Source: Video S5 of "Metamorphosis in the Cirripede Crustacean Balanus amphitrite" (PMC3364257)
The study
The authors follow laboratory-reared larvae of the acorn barnacle Balanus amphitrite (cyprids, the settling larval stage) after they cement themselves to a surface, and use video microscopy to describe and time the change into a juvenile barnacle. They divide the process into six descriptive phases.

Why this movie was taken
It gives a lateral (side) view of phases 4 and 5, late in the process; the opening title card reads "VIDEO 5 Phase 4 and 5". Live, untreated animals were kept in filtered seawater in a Petri dish at room temperature and filmed with a digital camera on an inverted light microscope. No fluorescent marker or stain is described for the videos, so colours are not reporters. Small rocks or cover slip pieces were put in some dishes so that cyprids settled in different orientations; whether the support seen here is one of these is not stated. Single panel. The videos were edited; frame interval, playback speed and scale are not given, and no clock or scale bar is seen in the supplied frames. No structures are labelled in those frames.

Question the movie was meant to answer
What changes in the animal's outer form, coverings, movements and appendages can be seen from the side during these two phases?

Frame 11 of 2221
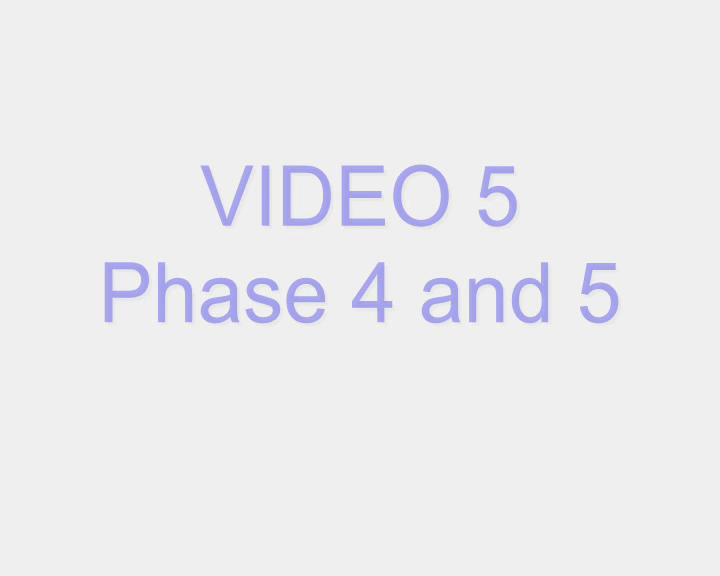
The system is a cyprid of *Balanus amphitrite* turning into a sessile juvenile barnacle. The cyprid is a non-feeding larva living on stored lipid and protein. A bivalved carapace encloses its body, six pairs of thoracic limbs drive swimming, and paired antennules let it explore surfaces. Once it chooses a site, cement glands secrete through the antennules and fix it head-down for life.

Metamorphosis is then tied to a moult. From other work, the epidermis separates from the larval cuticle and lays down juvenile cuticle beneath it, larval swimming muscle breaks down, and the thorax rotates inside the mantle cavity so that the limbs, future feeding cirri, come to face away from the substrate. In arthropods generally, ecdysteroids and juvenile hormone control such transitions.

The side view should test how the late steps look mechanically: whether the body rises on its attachment, how the old carapace comes off, and what becomes of the antennules and limbs. Muscle contraction and fluid pressure probably supply the force.

Only the title card is visible so far, so it shows no animal. It places the coming footage in phases 4 and 5, so the animal should already be cemented and well into metamorphosis; its actual starting condition must wait for the next frames.

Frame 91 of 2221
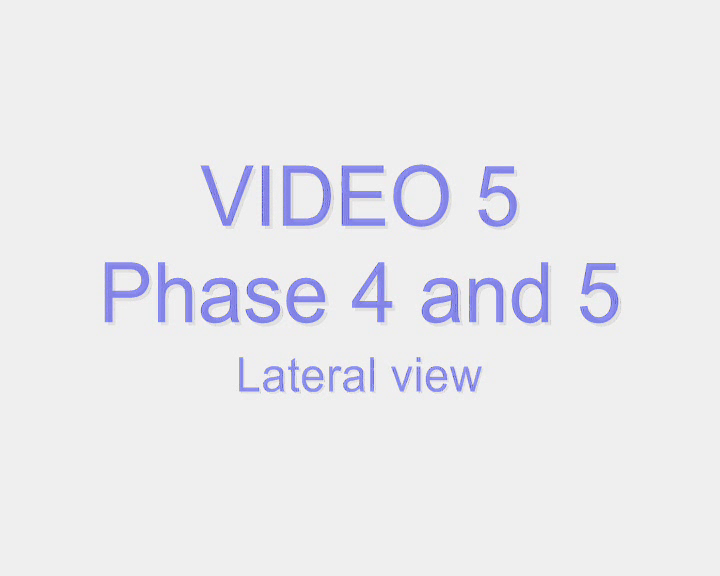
The barnacle itself has not yet appeared, so nothing about its metamorphosis can be read from this interval; the title only adds "Lateral view" before starting to fade, and no developmental time can be assigned to it.

The side view matters because the animal's main axis of change should lie in this plane. A cemented cyprid is anchored at its antennules, and the juvenile will feed with its cirri directed away from that anchor. Seen in profile, lifting or tilting of the body, the gap between old carapace and new body surface, and any stretching or withdrawal at the antennules can in principle be told apart, whereas a view straight down onto the attachment would superimpose them. Profile should also help separate active, rhythmic muscular movement from slow change in body shape, although without a known frame interval neither can be given a rate.

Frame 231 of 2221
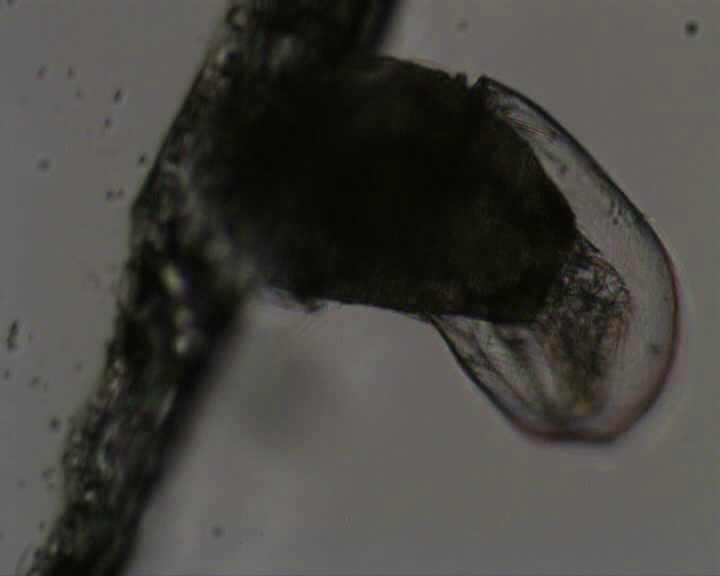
The young barnacle is already partway out of its larval skin when it first appears, in the phase the authors title "Shedding of the cypris cuticle". Its opaque living body sits broadly against a support, while the old carapace is a clear, empty hood over the free end, with a wide gap between the two. The epidermis must therefore have let go of this cuticle earlier, and a new surface presumably lies beneath. The hood keeps its rounded shape without tissue inside, as expected of stiff chitin and protein.

The tangled, bristly mass inside the hood, next to the free end of the body, is probably the cast lining of the thorax and its setose swimming limbs, coming away with the carapace. The body is probably dark because packed tissue and remaining reserves block transmitted light. The antennules cannot be made out at the base. A single view of the animal shows how far shedding has gone, but not whether muscle or fluid pressure drives it.

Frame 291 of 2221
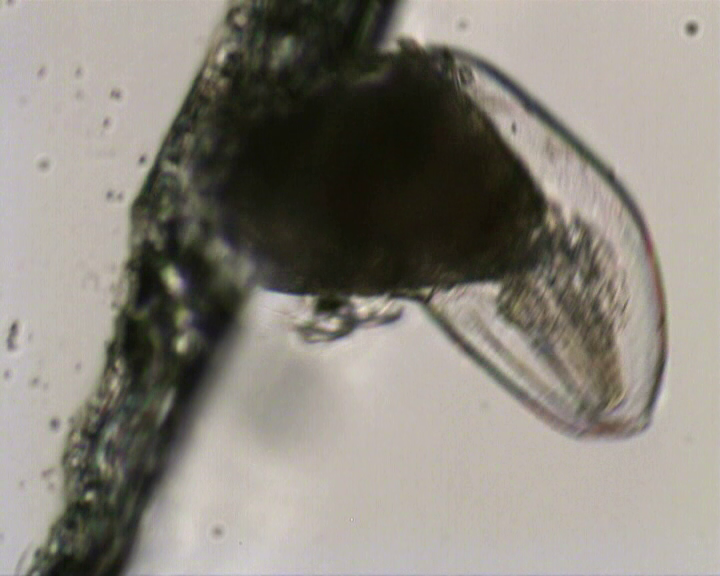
The juvenile is now pulling its body back out of the larval lining and starting to swing, while the carapace stays on as a cap. Its free end first draws in toward the support and narrows from a blunt face to a cone. The bristly mass, which stays in contact with that tip, lengthens from a tangle into roughly parallel strands reaching toward the far end of the hood. That combing-out suggests tension between body and cast skin, and it strengthens the reading of this mass as shed limb and thorax cuticle. The retraction comes in a short burst midway, but the largest swing follows it: body and hood bend down toward the underside, then sweep back up and are still rising as the interval ends. This reversal fits muscular contraction better than steady swelling.

The hood tilts and narrows with the body but keeps its rim against both sides, so it has not come free. Crumpled, translucent material now protrudes from the body's underside near the base. It is probably cast antennular cuticle: in the authors' companion side view of another animal (Video S3), material in this place is labelled antennular cuticle, with the compound eyes among it. A refocus may have helped reveal it.

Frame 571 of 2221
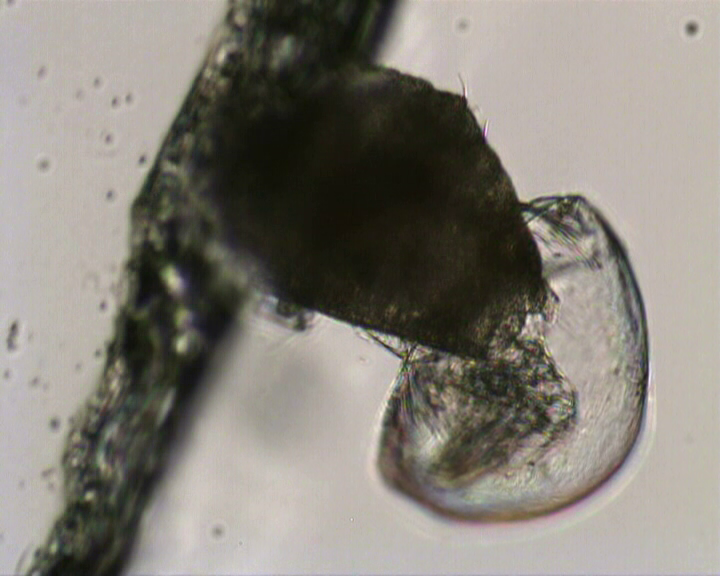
The juvenile is working the carapace off by swinging its anchored body, an effect the authors caption as "vigorous body movements". The free end bends toward the underside, then swings partly back, while the broad base stays fixed. This reversal favours muscle over steady swelling, although fluid pressure may transmit the force.

The carapace peels unevenly. Its rim slips far down the upper flank but moves little along the underside, where fine strands hold it like a hinge. Most slippage precedes the backswing; afterwards the hood advances little and is still tethered. It also changes from a long cap to a broad, rounded bowl, so the empty cuticle is more pliable than I implied earlier, though turning or gaping valves could contribute.

The bared flank carries fine bristles, probably sensory setae of the juvenile cuticle. At the tip, a ragged notch opens beside the cast limb lining, which remains attached there. This is probably the future opening for the cirri, but no limbs are identifiable.

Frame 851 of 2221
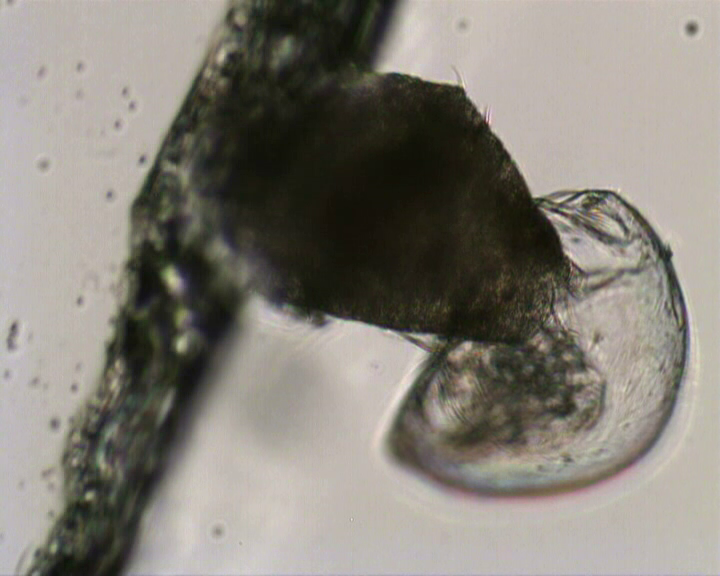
The juvenile straightens and lengthens slightly on its fixed base, then largely holds that posture, so this is a lull in the shedding rather than a release. The free end lifts away from the underside, mostly in one early shift followed by smaller adjustments. This continues the backswing and fits muscle extending the body, perhaps through displaced body fluid.

The carapace is mainly carried along with the tip. Its underside rim slips only a little farther outward and its strands persist, while the upper rim still touches the flank. A crease running from the tip to the carapace wall becomes clearer, probably because the empty cuticle is folding as the body moves against it.

The ragged notch narrows and fine, hair-like projections fringe the tip. A mobile opening margin would explain this, but rotation could too, so the notch remains only a possible cirral opening. The cast limb lining looks more compact yet still touches the tip, and some of its softer texture is probably focus. No beating cirri are visible.

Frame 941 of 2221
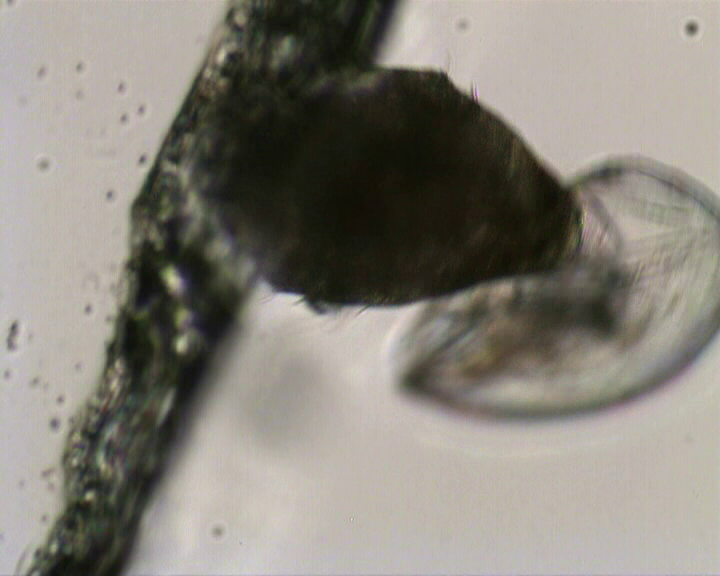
The juvenile has resumed shedding and now pulls its tip almost clear of the larval skin. After a nearly still start, the downturned free end lifts away from the underside and rounds off while the base stays put. The hood swings outward with it, and the body slides out of its mouth, baring almost the whole underside. This burst after a pause again fits muscle, probably working through body fluid.

The cast limb lining no longer sits directly against the tip. A clear, finely striated membrane stretches between them, probably thin larval cuticle being drawn from the future opening, so the skin is tethered mainly at the tip. The underside strands can no longer be followed to the flank, although the hood has left focus, so their breakage is unproven.

As the body withdrew, the earlier crease appeared to run on toward the underside strands, so it is more likely a carapace valve edge than a fold made by pressure.

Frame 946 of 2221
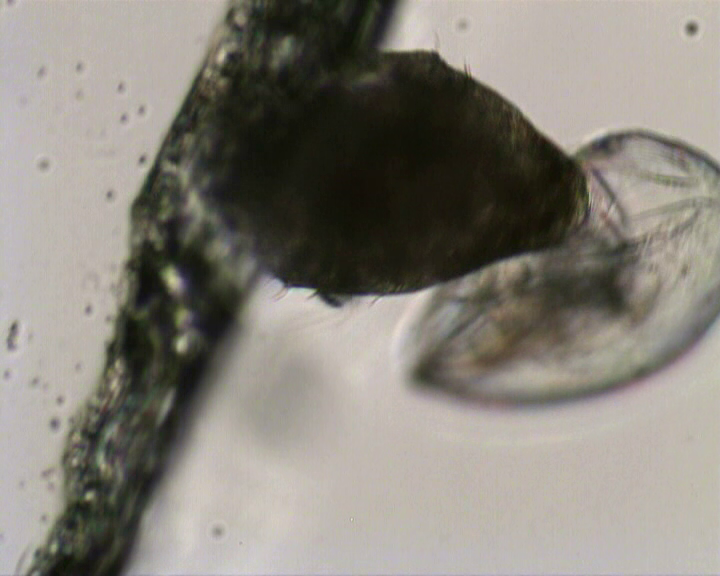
The juvenile jerks its body upward on the fixed base, away from the underside, in a brisk stroke with no hold within the interval. Flank, tip and hood turn through much the same arc while the support stays still, so muscles probably lever the body from near its attachment rather than squeezing the tip out of the skin.

The stroke adds little shedding. The carapace is carried along, and the clear membrane between tip and cast limb lining barely lengthens, so this tether transmits the pull without visibly giving way. The membrane now shows a crisp, folded edge, which fits a thin sheet or collar of old cuticle, though sharper focus contributes.

With the hood better focused, still no strands bridge its lower rim and the bristled underside. This strengthens the case that the hinge there has parted, leaving the tip as the main visible attachment.

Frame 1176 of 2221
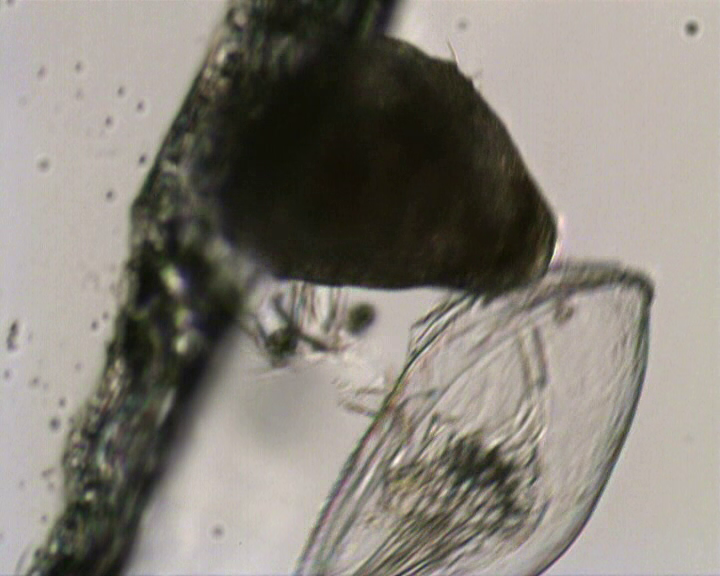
The juvenile is discarding its larval sensory and swimming equipment along with the carapace. The body first lifts well beyond its earlier stroke, and the hood swings off its tip to lie along the underside. The tip then shows only a thin clear fringe, so the tether there has probably parted, although the hood still overlaps the body and may retain a hidden attachment.

Near the base, where crumpled cuticle protruded earlier, a dark body comes into view from the underside, then a second, among fine strands. The authors label them compound eyes. Their dark pigment suggests that eye tissue, not just cuticle, is being cast off. Cyprids are known to lose these eyes at metamorphosis, when searching for a site is over. The strands are probably antennular cuticle, which the authors label beside the eyes in a companion side view (Video S3). The labels also confirm that the bristly mass is the thoracopods.

The body then bends back toward the underside, pushing or carrying the hood with it. The apparent pause under the labels is a frozen frame, not a rest. When motion returns, the bend is still under way and the eyes sink with the underside, so they are still held loosely near the body; how they connect to the carapace is unclear.

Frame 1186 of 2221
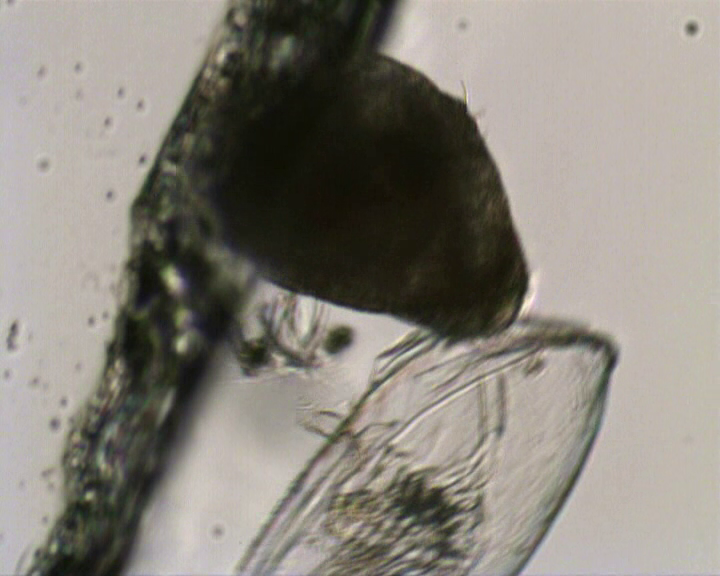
The juvenile continues its bend toward the underside without pausing. The base stays fixed while tip and upper flank bristles swing together, and the outer flank changes from nearly straight to bowed. This fits muscles shortening the underside and stretching the opposite flank, with body fluid probably transmitting the force.

The carapace travels with the tip without a visible gap opening, and the thoracopod lining inside it keeps its place. Because the body moves toward the hood, pushing alone could explain this, so the stroke cannot show whether a hidden tether remains.

The cast compound eyes keep sinking toward the support as the underside descends, and the fine strands above them bow. They stay the same distance apart, suggesting that larval cuticle, probably that of the antennules, links them and holds them loosely near the body. They still appear separate from the carapace.

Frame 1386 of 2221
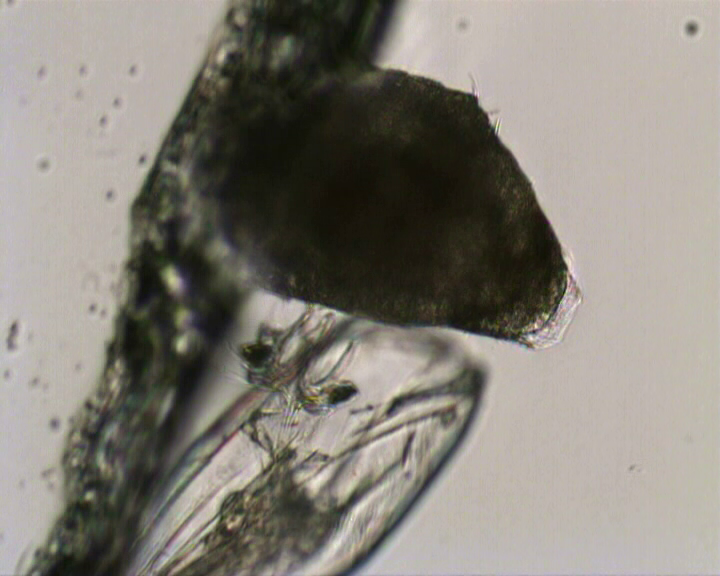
The juvenile has freed its tip from the carapace. It first bends farther toward the underside, driving its tip against the hood and pushing it toward the support. It then reverses in a quick lift that slows to gradual extension. The hood barely follows and keeps slipping toward the base, so a gap opens beside the tip. This strengthens the case that the tip tether has parted, and fits muscles alternately bending and straightening the anchored body, with body fluid probably transmitting the force.

A clear collar stays on the bared tip and moves with it. It could be a remnant of larval cuticle or the thin juvenile margin of the future opening; no cirri are visible.

The cast eyes no longer move as one with the body: the nearer-base eye rises again while the outer one stays low. Their strands now cross the hood's mouth and seem to run toward the thoracopod lining, so my view that they are separate from the carapace is less secure, though overlap could mimic a link.

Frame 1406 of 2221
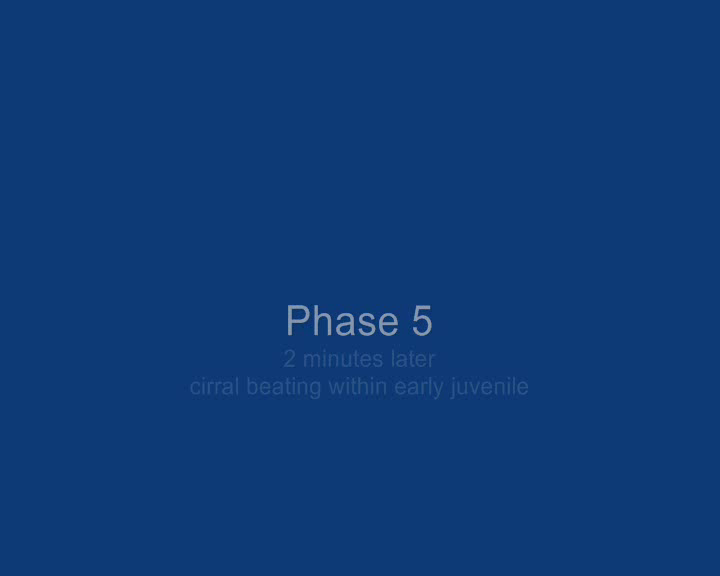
The juvenile passes from shedding its larval skin to using its new limbs, according to the authors' card, which reads "Phase 5", "2 minutes later", "cirral beating within early juvenile". No beating has been seen yet. In the last view of phase 4 the body held its posture, with the tip bare and the carapace and cast eyes still lying against its underside, so final separation is unproven.

The card gives the movie's first time anchor: minutes, not hours, separate shedding from limb movement. That is too short to build limbs, so the cirri, with their muscles and nerve control, were probably largely formed beneath the thoracopod cuticle before it came off. In barnacles generally, the cyprid's six limb pairs become the six pairs of cirri. "Within" suggests movement inside the mantle cavity rather than feeding strokes outside. It may exercise the new limbs or move water through the cavity. The opaque body could have hidden earlier beating, so its onset cannot be fixed here.

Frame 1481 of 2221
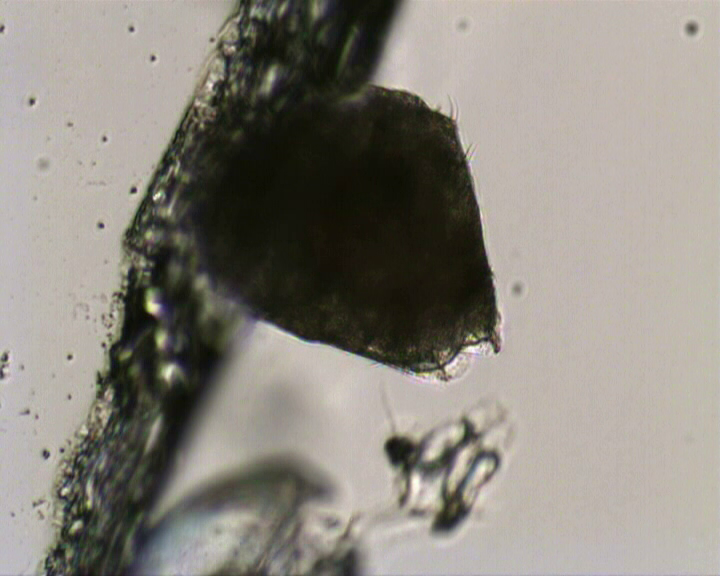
The juvenile now stands free of its larval skin, fixed only by its broad base, and its outer surface is the new cuticle. Clear water separates its whole underside from the cast carapace, which lies by the support. Separation, unproven at the end of phase 4, was therefore finished within the two minutes cut from the film, though how the last contacts parted was not seen.

The cast eyes, probably the two dark bodies beside the carapace, are joined by a looped cuticular frame, with a faint strand apparently running to the hood. The frame is probably the shed antennular cuticle: the authors label the same paired, hollow loops and eyes that way in a companion side view (Video S3). This supports one loosely linked set of shed parts, so my earlier view of the eyes as separate from the carapace was probably wrong, and it suggests that the antennules' lining left with the eyes.

The tip is indented between two firm corners, with a clear, lobed membrane across the gap. Its persistence after shedding favours a soft juvenile margin around the future opening; in Video S3 the similar clear border is labelled the apical crest of the mantle aperture. No cirri show through the opaque body, and this view alone cannot reveal beating.

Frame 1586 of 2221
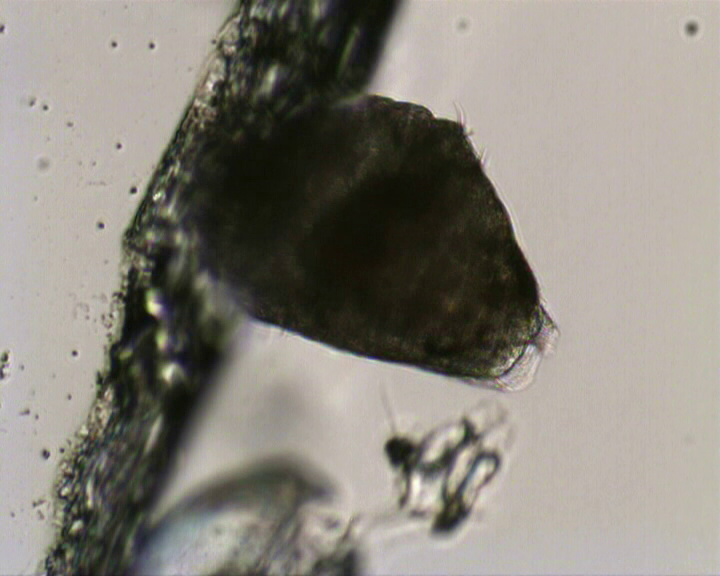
The juvenile extends its free end away from the support, changing from a blunt, bent form to a tapering cone on the same fixed base, and tissue rocks repeatedly inside it. Most of the extension comes early and then slows to a creep, while the cast eyes and carapace stay still, so the animal itself is moving rather than being carried by water flow. As the tip advances, the shoulder near the base sinks slightly and wrinkles. This suggests that muscles there shorten and shift body fluid toward the tip, stretching the still-flexible juvenile wall.

The clear membrane projects farther beyond a firm, curved rim and shows faint folds. Its spreading with the tip strengthens the reading of a soft margin around the opening.

Inside, a darker core, perhaps the thorax with its limbs, now stands out from paler tissue. Once the outline has nearly settled, the core's outer part tilts and curls and returns about four times, and the tissue nearer the tip shifts with it. No single cirrus is resolved, but a repeated inner motion under an almost steady wall is probably the beating the authors announce, here only minutes after shedding.

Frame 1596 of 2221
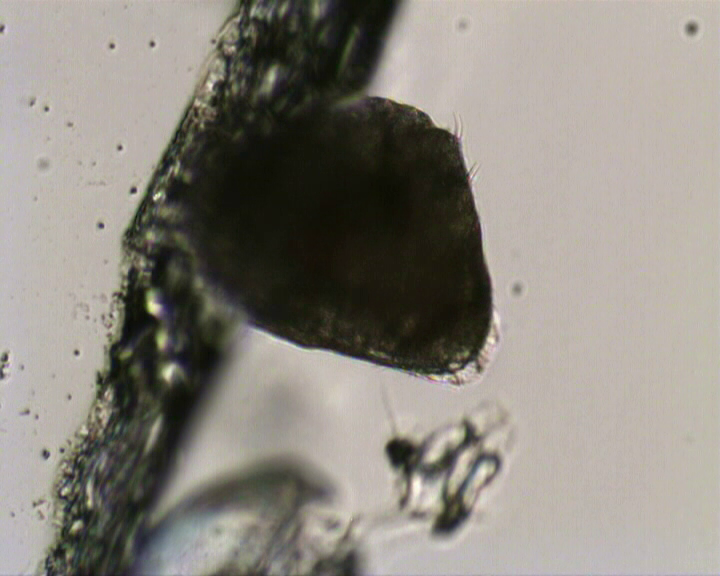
The juvenile abruptly reverses its extension, drawing its free end back toward the fixed base until the cone becomes a blunt, broad face. Most of the withdrawal comes in one quick stroke midway, several times faster than the quickest part of the preceding extension. The cast eyes and carapace stay still, so this is the animal's own movement. Muscles running from the base toward the tip probably shorten and push body fluid outward against the flexible wall. The movement resembles a pumping cycle or a protective withdrawal, but one reversal does not establish a rhythm.

As the tip withdraws, the clear membrane collapses into a narrow, scalloped fringe against the rim. Spreading with extension and folding with retraction is what a soft juvenile margin around the mantle aperture should do.

The paler interior darkens again, as expected if tissue packs into a shorter, thicker body, although rotation could contribute. The rocking core is lost from view as this happens, so it is unclear whether the limbs stop.

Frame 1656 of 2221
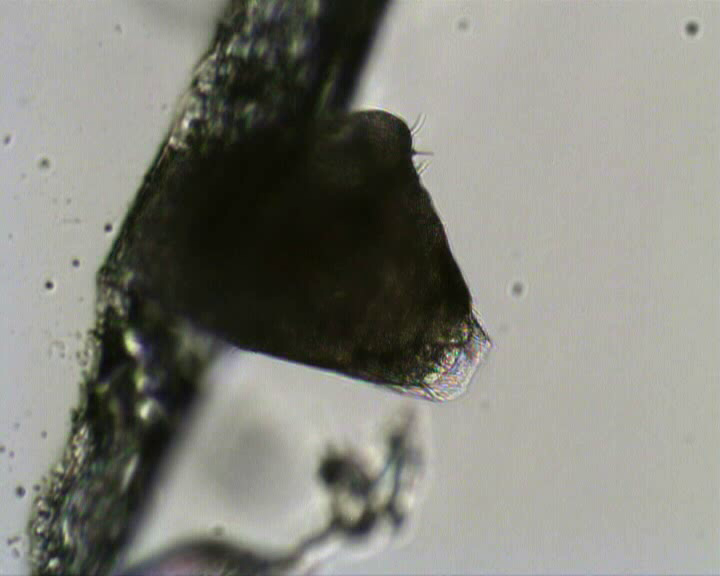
The juvenile finishes its withdrawal, holds the contraction and then, after what is probably an edit, appears in a newly extended posture. Its blunt tip shortens a little more, then lifts slowly away from the underside until it is almost still, with the clear membrane folded against the rim. The inner rocking seen while it was extended is no longer detectable, so the limbs have probably paused, although the packed, darker body could hide small strokes. No second extension and withdrawal follows before the cut, so the body-pumping rhythm I raised remains unsupported.

The support, cast eyes and hood then change position together with the view, so the juvenile's extension cannot be timed and may include rotation. Its flank now slopes from a rounded, bristled shoulder to a narrow, projecting tip, where the membrane has reopened into a wide collar. This second opening with extension supports a soft, repeatedly foldable juvenile margin. Fine curved lines and bright, granular tissue now show through it. They could be setae or cirral tips near the opening, but membrane folds would look similar.

A cord now runs clearly from the eye frame to the hood, strengthening the view that the cast parts remain linked.

